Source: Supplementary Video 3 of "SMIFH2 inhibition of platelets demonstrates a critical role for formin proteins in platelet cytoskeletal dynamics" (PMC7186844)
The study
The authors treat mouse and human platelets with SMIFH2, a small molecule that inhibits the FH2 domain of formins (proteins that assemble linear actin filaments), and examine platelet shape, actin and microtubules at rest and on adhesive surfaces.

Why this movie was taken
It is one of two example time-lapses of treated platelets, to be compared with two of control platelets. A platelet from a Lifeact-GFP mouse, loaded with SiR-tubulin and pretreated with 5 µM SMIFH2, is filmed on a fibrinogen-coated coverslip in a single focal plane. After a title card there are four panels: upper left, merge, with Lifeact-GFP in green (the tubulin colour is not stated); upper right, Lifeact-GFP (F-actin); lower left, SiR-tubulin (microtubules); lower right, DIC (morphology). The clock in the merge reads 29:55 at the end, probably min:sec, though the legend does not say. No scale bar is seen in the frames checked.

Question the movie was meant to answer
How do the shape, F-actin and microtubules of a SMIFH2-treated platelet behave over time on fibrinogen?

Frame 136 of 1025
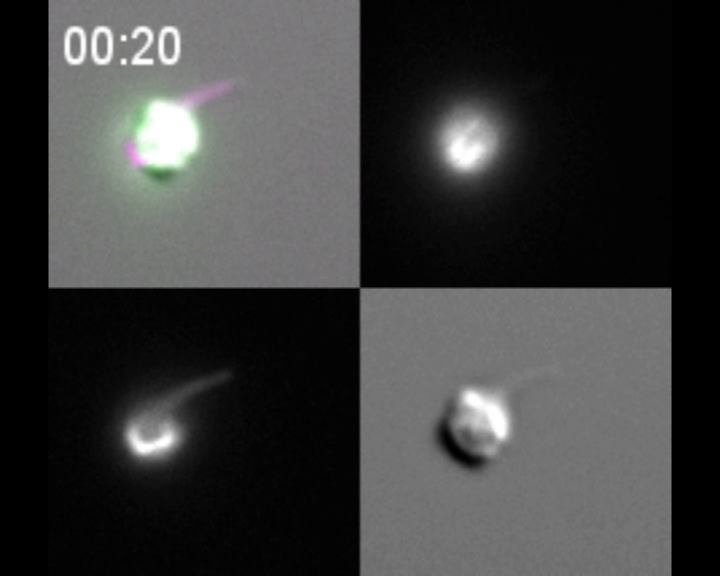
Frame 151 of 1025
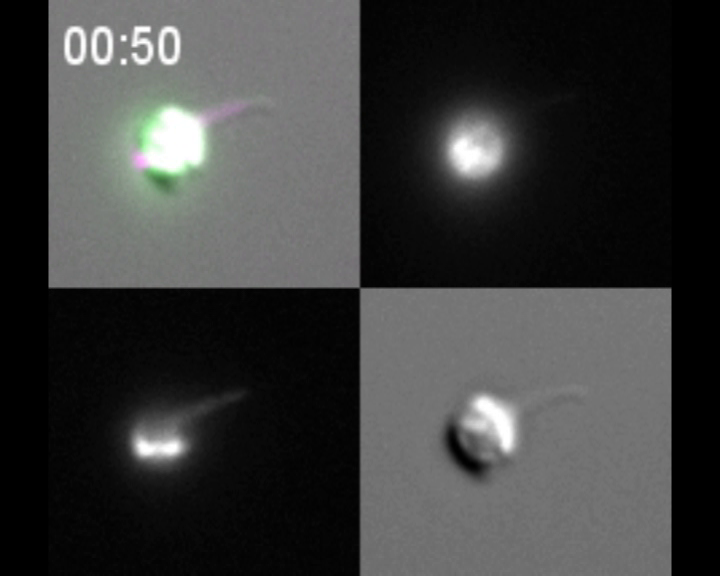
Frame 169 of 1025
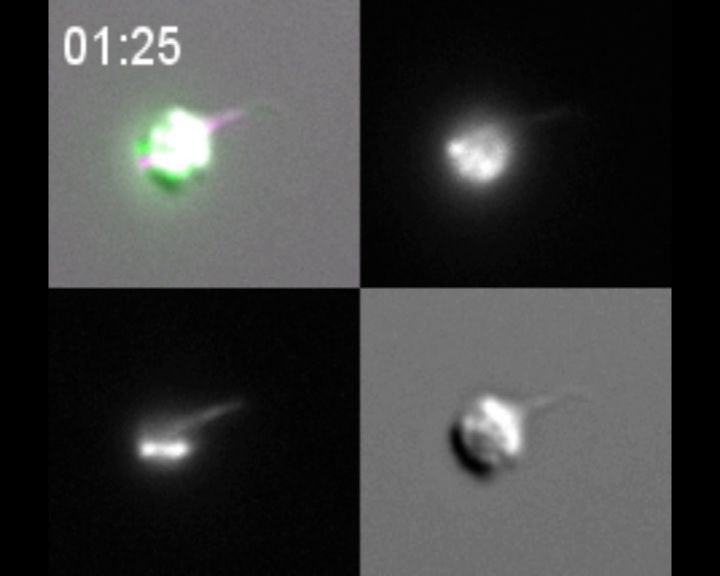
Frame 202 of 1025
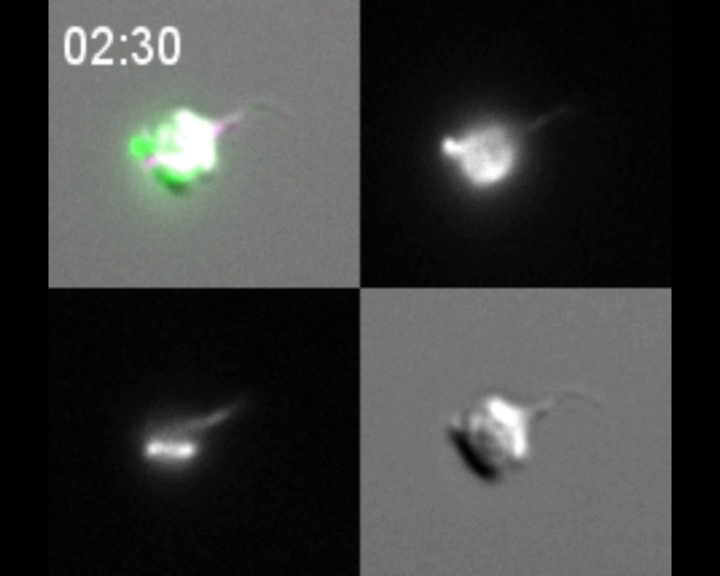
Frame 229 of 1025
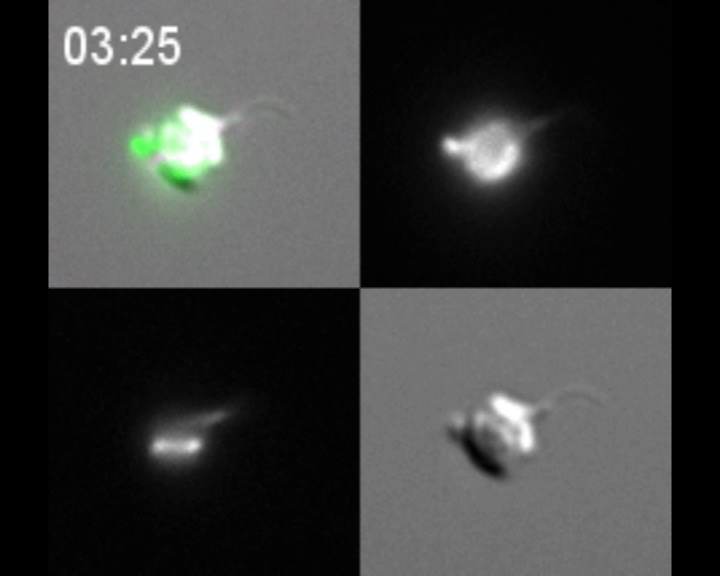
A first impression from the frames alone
Tail microtubules look continuous with the small marginal ring, as in a proplatelet end, and then withdraw toward the body. Frames: at 00:20 the SiR-tubulin ring and tail form a lasso-like figure, and the tail signal runs into the body rather than starting at its edge. The end of the labelled segment is nearly stationary until about 03:30. By about 06:30 it lies closer to the body, while the arc in DIC stays put. Established knowledge: a looped microtubule bundle with a shaft is the architecture of a proplatelet end, and circulating barbell or teardrop intermediates exist. Inference: this may be an incompletely separated proplatelet piece whose microtubule shaft is drawn in or shortens, leaving a tubulin-poor membrane tail. Dimming of the probe could mimic the shortening.

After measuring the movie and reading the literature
Tailed platelet's tubulin tail fades from its tip
In one formin-inhibited mouse platelet that landed already carrying a tubulin-containing tail, the tail's tubulin signal faded from the tip inwards over about six minutes, faster than in the body, while the membrane tail stayed in place.

Platelets normally hold their microtubules in a closed marginal ring. This platelet, 1 of about 7 adhered platelets in four movies (treated 1 of 3, control 0 of 4), also carries a thin tail. The first reader proposed that ring and tail form one lasso, like a proplatelet end, whose shaft is withdrawn.

Two parts of that claim cannot be established here. A single widefield plane cannot show whether the tail joins the ring: the early frames look like a lasso, but filtering leaves a weak stretch, and later the tail sits at one shoulder of the tilted ring. And withdrawal is mostly dimming: normalised to its own peak, the tail's end moves only about 12 px.

What is seen: the tubulin tail is faintly visible while the cell is still out of focus and moving, so it was brought along, not grown on fibrinogen. The tubulin tip stays at x = 203-208 until about 230 s, then recedes to 172 by 392 s, while the DIC tip stays near 246. The early shortening relative to the ring is the body moving toward the tip. After that, by 332 s, body tubulin is 0.73 of its value near 183 s, but the near, middle and far tail are 0.20, 0.06 and 0.04. Fading at the body's rate predicts an end at 81 px from the ring; it is at 61. Scaling by the tail's own dimming predicts 68. So tail tubulin is lost faster than body tubulin and slightly tip-first.

Focus is not fully excluded. Mid-tail Lifeact holds at 242-332 s while tubulin vanishes, but both fell together at 183-242 s, near-tail Lifeact declined throughout, and both fall after 350 s.

No other live movie has such a tail; a long control filopodium has no visible tubulin. The fixed images hold similar cells: one tubulin-tailed ring in the untreated panel of Figure 5A, one at 5 uM in Figure S1C. Such tails therefore do not require SMIFH2.

Figure 3B shows this platelet and marks the DIC tail as a disrupted filopodium. The text reports faster ring loss and blebbing; I found no mention of the tubulin tail.

The nearest other paper opened describes shaft-like and barbell preplatelets in blood, with microtubule disassembly during maturation (PMC7614665). What remains new is one live example of tail tubulin lost ahead of the band. Polymer loss, proplatelet origin and drug effect are inferred or untested. Z-stacks, drug-free movies of tailed platelets and fixed counts would decide.

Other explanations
1. Uniform bleaching of probe at the body's rate: 8% as sole cause. For: body tubulin falls 1.37 to 0.47 from 64 to 510 s and control rings fade. Against: predicted end 80-81 px, observed 74 to 52; tail 0.20 or less when body is 0.73.
2. Tail or its bundle leaving the focal plane: 20% as main cause. For: the near tail is lost in DIC, the ring tilts after about 300 s, Lifeact falls with tubulin at 183-242 s and after 350 s. Against: mid-tail Lifeact steady at 242-332 s, width unchanged.
3. Shaft drawn in by sliding: 15%. For: the near tail brightens 0.72 to about 1.0 while the far tail dims before 213 s. Against: later loss is mostly dimming; body tubulin does not rise, but the tail holds too little signal for that to be a strong test.
4. Tail crossing over a closed ring instead of being continuous: 40%, untested. For: gap after filtering, arch with tail at one shoulder. Against: lasso look at frames 137-149.
5. Filopodium or process made on adhesion: 5-10%. Against: tail before settling; the one long control filopodium has no visible tubulin.

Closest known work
PMC7186844 (source; opened): same cell imaged; reports faster ring loss under SMIFH2, not tail loss.
PMC7614665 (CRLF3; opened, passages) is the nearest other paper: preplatelets in blood resemble shafts, barbells or giant platelets, rare in control smears; maturation needs tubulin bundle twisting, disassembly and severing. Same: shaft-bearing forms and disassembly. Left as new: tip-first loss of tail tubulin in one live adhering platelet.
PMC11285727 (review; opened, passages): teardrop proplatelet swellings, barbell interconversion, calcium-driven depolymerisation after activation. Differs: no tail loss on a surface.
PMC8635707 (mDia1/Fhod1 knockout; opened, passages): patchy coils; no tailed forms in the passages read.
PMC6678703 (review; opened, passages): nothing on tails found.
PMC13372745 (OCRL; search abstract only, not opened): circulating barbell-shaped immature forms.

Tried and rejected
A first panel offset of 348 px was wrong and displaced tubulin from DIC; corrected to 312 px, overlays redone. A ring-percentage threshold for tail length failed once the ring dimmed. Pure body-rate bleaching rejected. A large clean retraction rejected: tail-specific dimming reproduces most of it and shape-normalised ends move little. Lifeact as a focus control gave a mixed answer. No tubulin-filled filopodium seen in live controls.

